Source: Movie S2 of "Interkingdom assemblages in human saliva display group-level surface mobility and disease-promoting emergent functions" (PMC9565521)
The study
The authors let the two species form mixed groups ("assemblages") in saliva, let these bind to saliva-coated hydroxyapatite discs that mimic tooth enamel, and film biofilm development in a flow cell by confocal microscopy.

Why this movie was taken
It is the untreated two-species case; companion movies show S. mutans alone and assemblages treated with the fungicide nystatin. S. mutans UA159 is stained with Syto9 (green); C. albicans SN250 expresses tdTomato (shown in cyan). Side views (xz) in three stacked panels: merged, C. albicans only (C.a.), S. mutans only (S.m.). The dashed line under each panel appears to mark the disc surface. Medium with 25% saliva and 1% sucrose flows at 100 µL/min, 37 °C. The printed clock runs from 0 to 420 min; the methods give one z-stack every 30 min, but the interval in this file is not certain. Scale bar 50 µm.

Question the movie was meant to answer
How do the fungal and bacterial parts of a surface-attached assemblage change in size, shape and position over time, and how do the two relate to each other?

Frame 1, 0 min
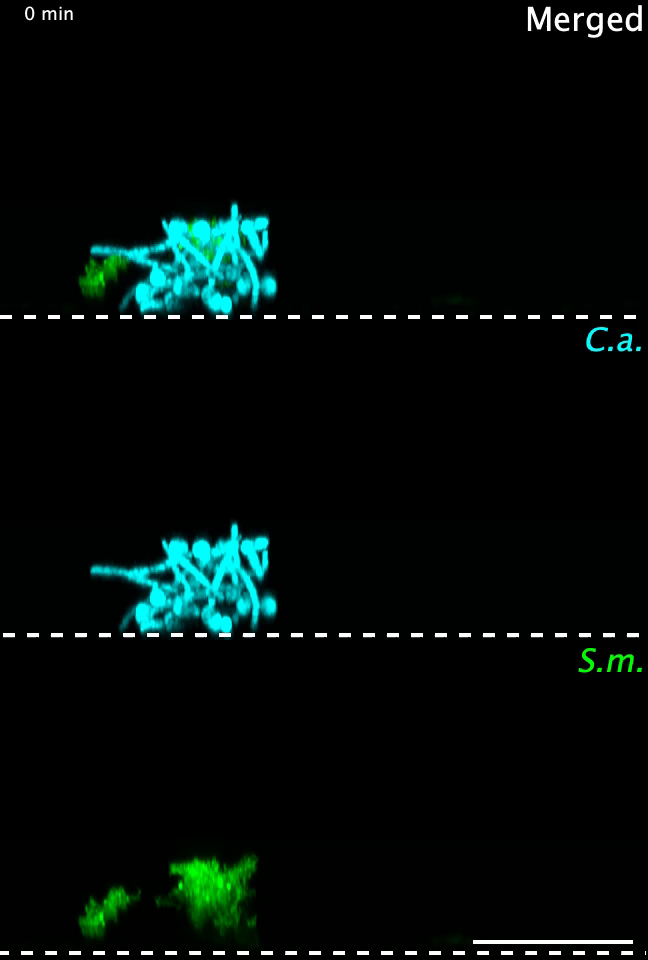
This is a preformed partnership between a fungus and a bacterium that has just been placed on a tooth-like surface. *Candida albicans* can grow as budding yeast or as hyphae that extend at their tips, and 37 °C favours the hyphae. *Streptococcus mutans* divides into chains and clusters. Other work shows that its secreted glucosyltransferases bind mannans on the fungal wall and turn sucrose into sticky glucans, which glue the partners together and to the surface. That matrix is unstained here, so its role can only be inferred. With sucrose and saliva flowing past, the experiment asks how each partner grows and whether the fungal scaffold shapes where the bacteria go.

At the start the assemblage already has an architecture, about 60 µm wide and 35 µm tall. Round yeast cells and slender filaments form an open lattice, with several fungal cells reaching the disc, so the fungus probably provides most of the anchorage. *S. mutans* is packed mainly in the middle and upper lattice, and a second cluster hangs beneath a filament projecting from one side. Most of these bacteria sit above the disc, apparently carried by the fungus rather than attached to enamel themselves. The neighbouring surface is almost bare, leaving room for both to expand.

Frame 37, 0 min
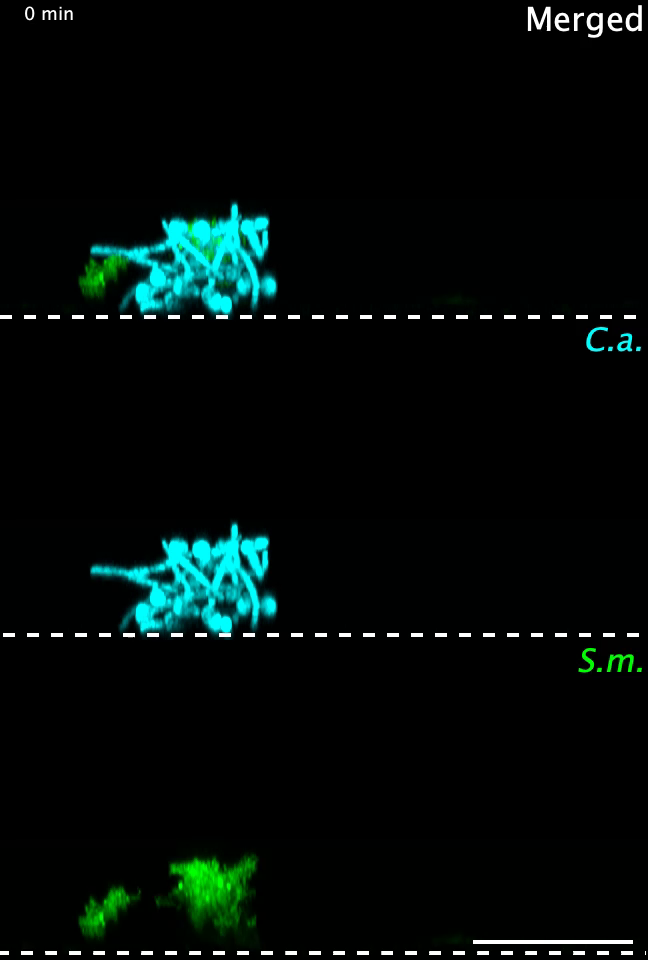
The assemblage has not had time to do anything: the clock still reads 0 min, and every yeast cell, filament and *S. mutans* cluster keeps exactly the same shape and place. This is the starting z-stack held on screen, so the stillness is not evidence of a growth lag, of firm attachment or of resistance to flow. It simply fixes the baseline: a fungal lattice in contact with the disc, bacteria held mostly above the surface, and only a very faint bacterial trace on the otherwise empty enamel mimic nearby. Growth by either partner has to be judged from the first stack with a later clock time.

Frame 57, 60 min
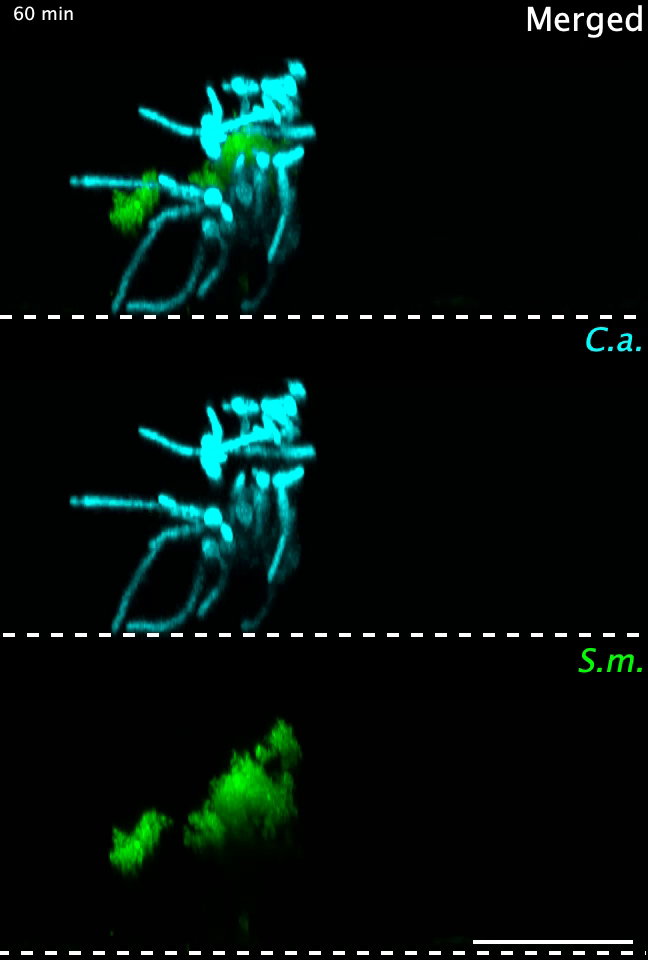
*C. albicans* has become a lifting scaffold: its hyphae lengthen between the disc and the original cluster, raising the cluster and its bacterial cargo off the surface. The fungal lattice grows from about 35 to 60 µm tall by 30 min and to about 80 µm by 60 min. The round yeast cells that crowded the disc have gone from the base, most likely carried upward, leaving a few long hyphae as legs with open space between them. Tips braced against the disc probably turn elongation into upward push; in other work, blocked *C. albicans* tips generate micronewton forces (PMC4371639). The side cluster's rise, 0.3–0.4 µm/min, fits single-hypha extension at this temperature, about 0.4 µm/min (PMC7643834). The lattice top climbs faster, 0.6–0.9 µm/min, so unfolding, swinging upright or lift by the flow probably adds to tip growth.

*S. mutans* rides along and already enlarges. The side cluster climbs roughly 20 µm still beneath its filament, about its own height, so transport dominates its change of place. Its side-view area also grows by about half, as does the main mass as it rises and spreads along the upper fungus, which suggests early division or matrix swelling, although tilting can change a projected area. Both clusters stay with the moving fungus, which supports firm binding, perhaps through glucans. The surrounding disc remains almost uncolonised.

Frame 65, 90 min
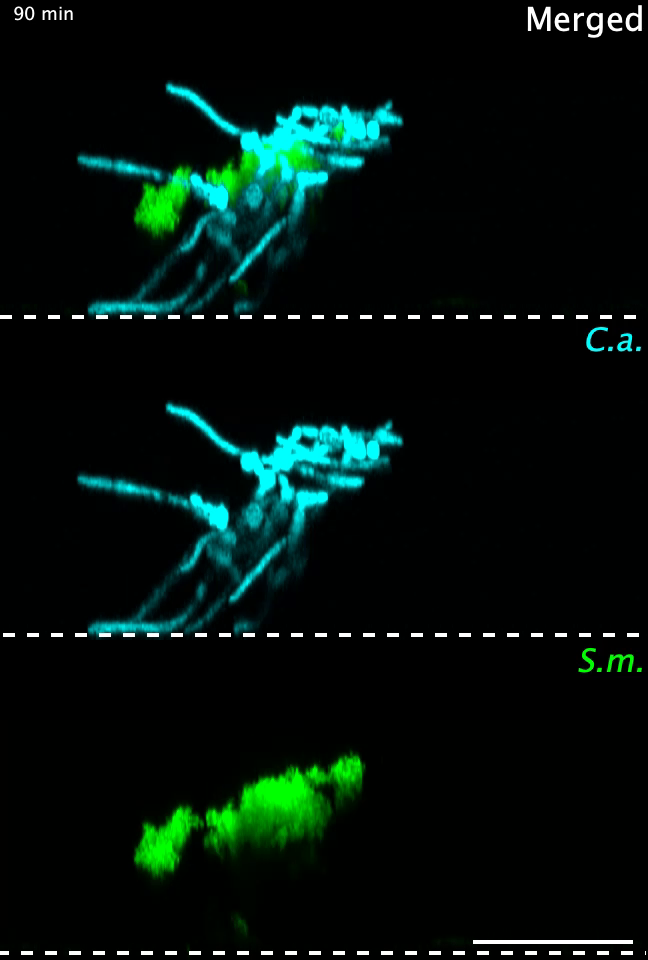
The scaffold now leans over on anchored feet instead of rising further. The *C. albicans* crown swings sideways by roughly 25–30 µm and flattens, so total height slips from about 80 to 73 µm, while the leg hyphae tilt the same way and stay in contact with the disc. Flow drag on a tall, top-heavy structure could cause this, as could uneven elongation among the legs; the flow direction is not given.

Hyphal growth continues. The upper free filament lengthens by several micrometres, and hyphae at the base reach about 10 µm farther along the disc, opposite to the lean. Tips meeting the hard surface are probably deflected along it, which would widen the foothold.

*S. mutans* remains bound through this deformation: its main mass tilts with the crown, and the side cluster shifts about 8 µm with its filament. Both look somewhat denser and brighter, perhaps early proliferation, though reorientation or dye signal could contribute. The open disc is still almost free of bacteria.

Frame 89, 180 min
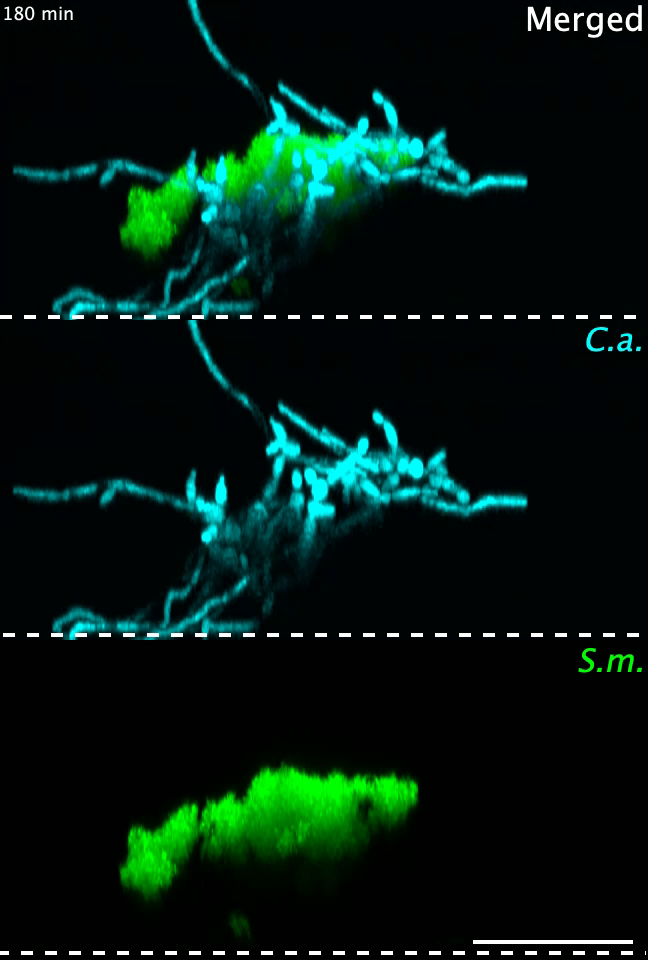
Both partners are now building outward in earnest on a scaffold whose early, large rearrangements have slowed. *C. albicans* extends hyphae in several directions. The upper filament leaves the imaged volume, so the fungus now stands at least about 98 µm tall; the side hypha gains about 20 µm, roughly 0.2 µm/min, and the leading crown hypha reaches almost 40 µm farther on the opposite side, partly carried by the crown. Short new outgrowths appear on the crown and beside the bacterial cluster, adding branches or buds. Two downward hyphae that ended above the disc at 90 min reach its level, one by 120 min and the other between about 150 and 180 min, probably adding struts. The lean progresses only modestly, and free hyphae still advance against it, so flow does not simply align growth.

*S. mutans* keeps expanding, and now clearly in place. Its side cluster grows by about 70% in side-view area and extends about 7 µm closer to the disc while the adjacent fungal cells barely move, which favours proliferation over transport, perhaps with matrix swelling. The main mass fills in and spreads along the crown, bringing the total bacterial span from about 70 to 93 µm. Its growth stays on the raised scaffold; the small patch near the disc hardly changes.

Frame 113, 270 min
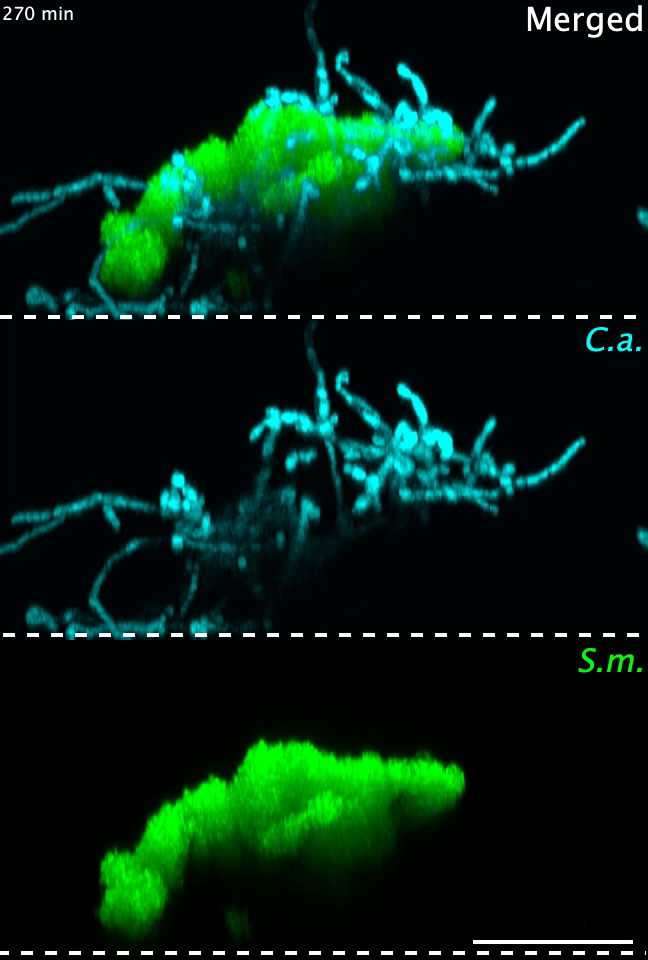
*S. mutans* is now merging into one continuous community on a scaffold that is still being stretched. The notch between side cluster and main mass fills in, and the bacterial span grows from about 93 to 114 µm. Division probably does much of this, with glucan matrix possibly adding volume. Not all of it is growth, because the *C. albicans* crown moves roughly 8–19 µm farther in the direction of the lean and rises about 8 µm, carrying bacteria with it. The side cluster's lower edge drops about 12 µm, to within 6 µm of the disc, by growing downward or sagging; the small patch near the disc still hardly changes.

*C. albicans* keeps building outward. The leading crown hypha reaches about 18 µm farther and turns upward. By 240 min a basal hypha arches around the side cluster, perhaps buckling as it elongates between two held ends. Other hyphae enter from beyond the field. Inner legs look fainter, possibly because the thicker bacterial mass blocks light.

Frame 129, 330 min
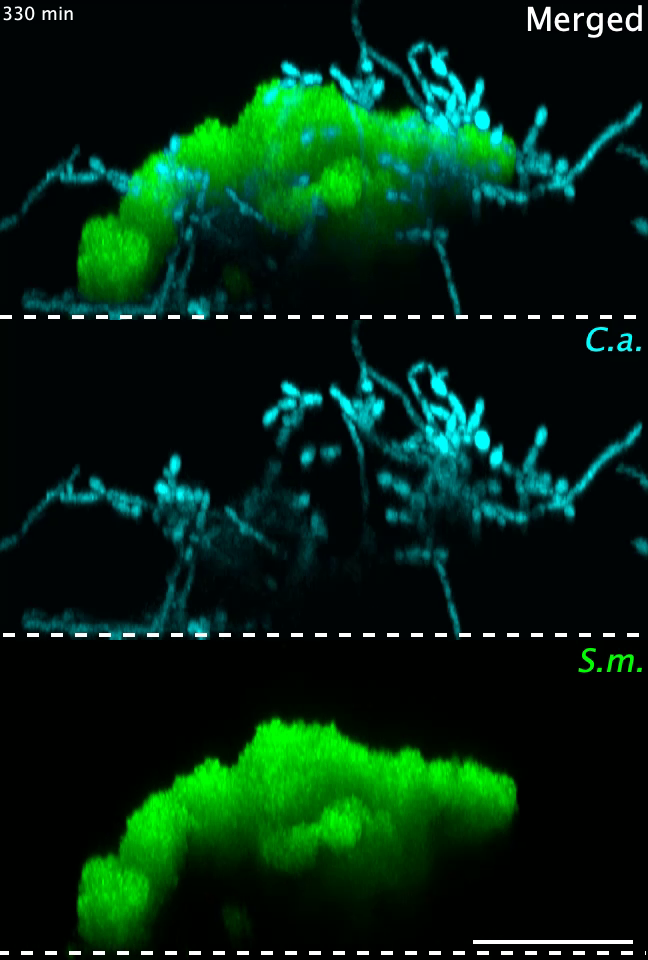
The assemblage is now widening faster than it rises, and part of the fungus beneath the overhanging crown is dropping to the disc. The outer *C. albicans* crown travels about 17 µm farther in the direction of the lean and sinks several micrometres; its leading hypha advances by a similar distance, so much of that is transport. A hypha beneath the crown hangs above the disc at 300 min and reaches disc level by 330 min. The row of cells it hangs from sinks by about 9 µm, the hypha swings steeper, and it looks no longer than before, so sagging and rotation explain the contact better than tip growth. Its tip also shifts about 13 µm against the crown's movement. It could brace the overhang from now on, but nothing here shows that it bears load.

*S. mutans* follows, its span growing from about 114 to 137 µm. The side cluster moves against the lean and downward, its lower edge now almost at the disc, which favours local growth or sagging over being carried along. An inner lobe also swells, while the patch near the disc does not.

The arched basal hypha, still clear at 300 min, can no longer be recognised at 330 min. It may have straightened among the nearby legs or be hidden by the enlarging side cluster.

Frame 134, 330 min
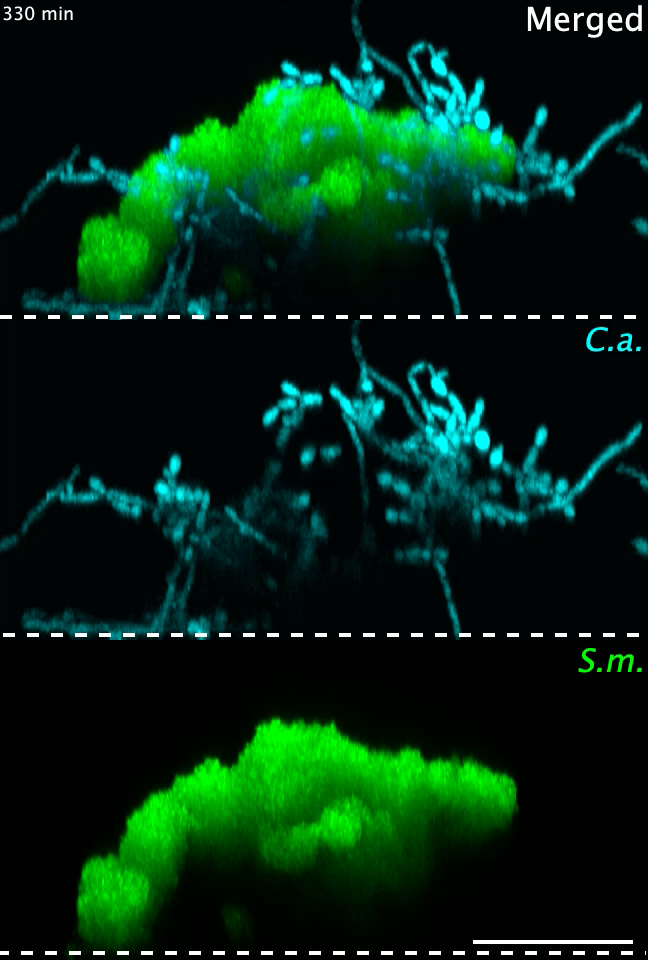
Neither partner has moved or grown here: the clock still reads 330 min, and every hypha and the outline of *S. mutans* stay the same. This is one z-stack held on screen, so it says nothing about a growth plateau or mechanical stability.

The held stack does show how the partnership is arranged. *C. albicans* hyphae extend beyond the bacterial mass on both sides, by roughly 40 µm on the leaning side, leaving fungal surface that *S. mutans* could still colonise. The bacteria form a canopy, sharp along its top but fading underneath, where the fungal signal also dims. Light loss through the dense mass probably contributes, so the space below may be less empty than it looks, and my reading that the small patch near the disc is not growing is less certain.

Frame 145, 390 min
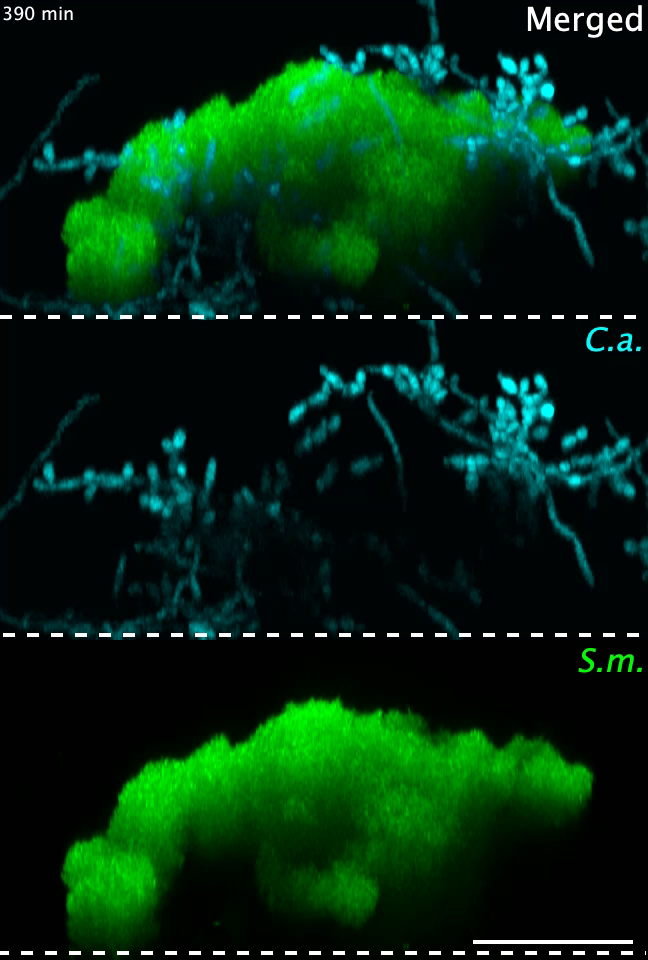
The two partners are now visibly spreading the assemblage from both ends. *S. mutans* grows from about 137 to 165 µm across. Most of this is on the leaning side, where the *C. albicans* crown travels about 20 µm outward and rises several micrometres, carrying bacteria with it. At the opposite end, the side cluster widens in both directions, from about 22 to 29 µm, which points to proliferation, perhaps with matrix swelling.

Beneath the canopy, the inner bacterial lobe sinks about 20 µm and the mass above it thickens, probably by growth plus sagging. The small patch near the disc is no longer visible, through shading or detachment.

The hypha that dropped to disc level beneath the crown is not propping up the overhang: its foot stays put while its upper part tips inward and down as the crown moves away. By 390 min another hypha, about 30 µm long, hangs from the crown, ending roughly 16 µm above the disc. It was not evident at 360 min. Growing that far in 30 min would need about 1 µm/min, more than twice the tip rate measured elsewhere at this temperature (PMC7643834), so it probably swung into view.

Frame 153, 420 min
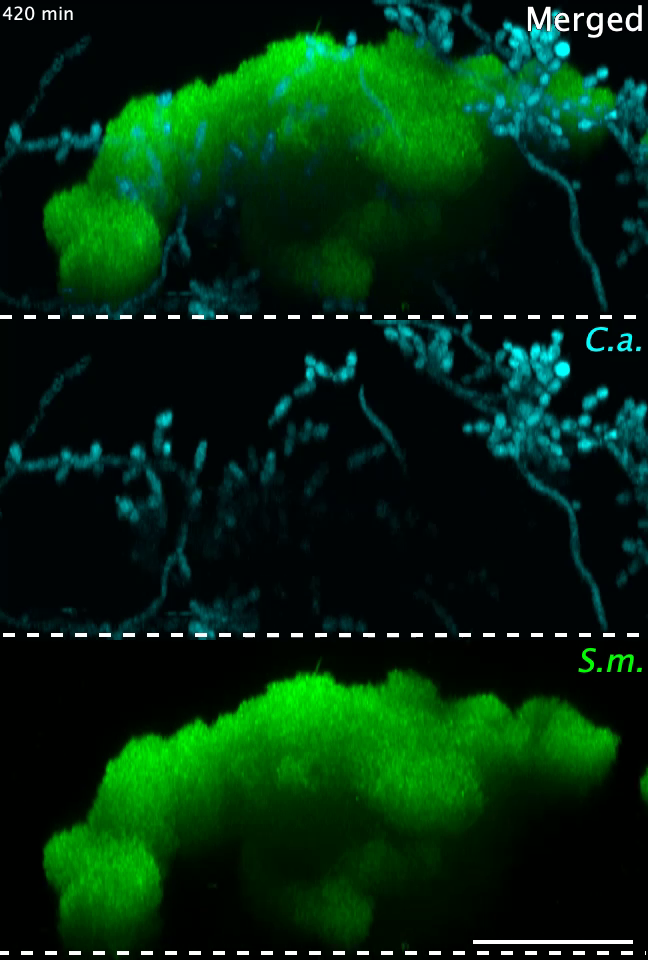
The assemblage is still expanding at 420 min with no sign of a plateau. *S. mutans* spans about 180 µm, up from 165, and its canopy top rises about 8 µm. *C. albicans* drives part of this: the crown on the leaning side climbs roughly 12 µm and moves a few micrometres outward, taking its bacterial edge along, while the side filament at the other end shifts about 9 µm the opposite way. The side cluster also widens from about 30 to 37 µm and bulges into two lobes, so proliferation, perhaps with matrix swelling, adds to transport.

The hypha hanging from the crown now reaches about disc level. Its tip descends about 15 µm while the crown rises, so sagging cannot explain it; elongation probably does, perhaps with some unbending, creating a possible new strut.

Beneath the canopy, a denser bacterial lobe forms while deeper bacteria and hyphae dim, probably through shading. A bacterial patch also appears beside fungus at the field edge. Visible bacterial growth still follows the fungal scaffold rather than spreading over open disc.

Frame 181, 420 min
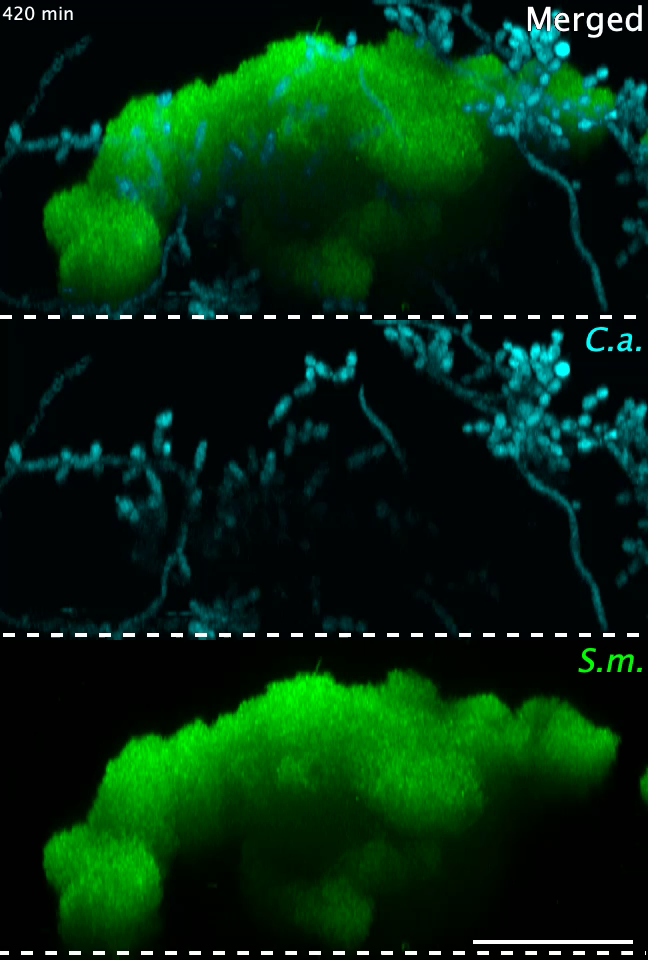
Neither partner moved or grew here: the clock still reads 420 min and every hypha and bacterial edge keeps its place, so this is the final z-stack held on screen, not an arrest of growth.

It shows the endpoint of the partnership. *S. mutans* forms one arched community about 180 µm across, its top nearly 90 µm above the disc, while *C. albicans* still extends past it at both ends. The crown carries dense clusters of rounded cells along its filaments, probably lateral yeast budding from hyphae, which would add binding surface as well as reach. Beneath the thickest bacteria both signals fade, so the fungal core may be hidden by light loss rather than absent.

Across the movie, fungal extension and movement repositioned the bacteria, and probable proliferation, perhaps with matrix, merged them. This suggests the scaffold guides bacterial spread, but dependence on fungal growth needs the bacteria-only and nystatin comparisons.

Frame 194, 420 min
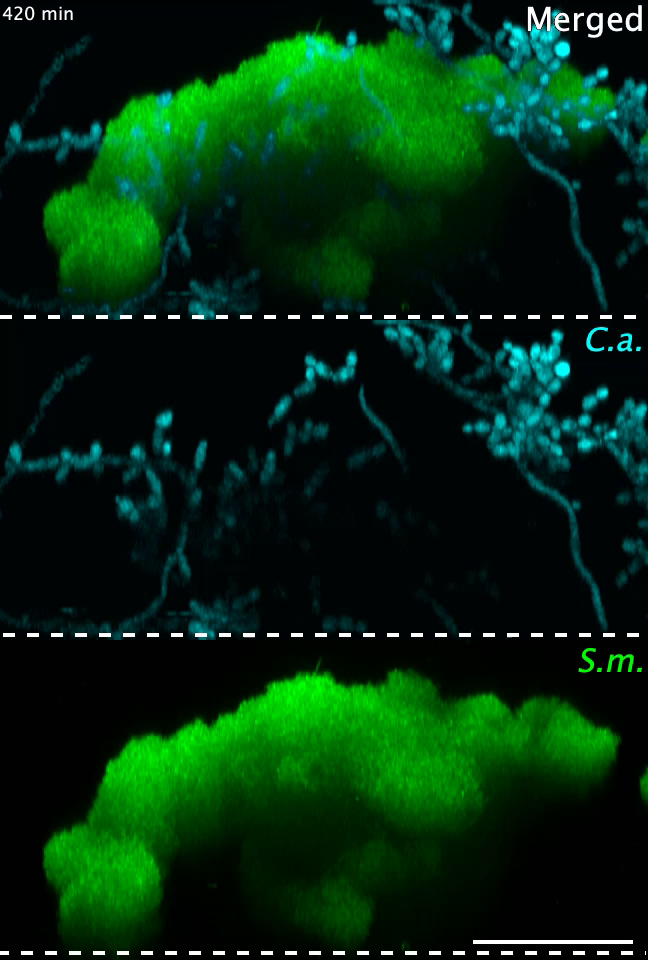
Neither partner moved or grew here: the clock still reads 420 min and every hypha, lateral bud and *S. mutans* edge keeps its place, so the final z-stack is simply being held. It cannot tell us whether the community had stopped growing or become mechanically stable.

The held view does bear on the dim interior. *C. albicans* cells remain visible at the disc beneath the flank, including a compact basal cluster, while fungal signal fades under the thickest bacteria. That pattern fits light loss through the canopy, although sparse fungus there remains possible. *S. mutans* signal persists low under the canopy too, so the space is not empty of bacteria. Outside the canopy, the disc beneath the leaning crown carries a hypha reaching disc level but no obvious bacterial layer, consistent with bacteria expanding mainly on the raised fungal scaffold.

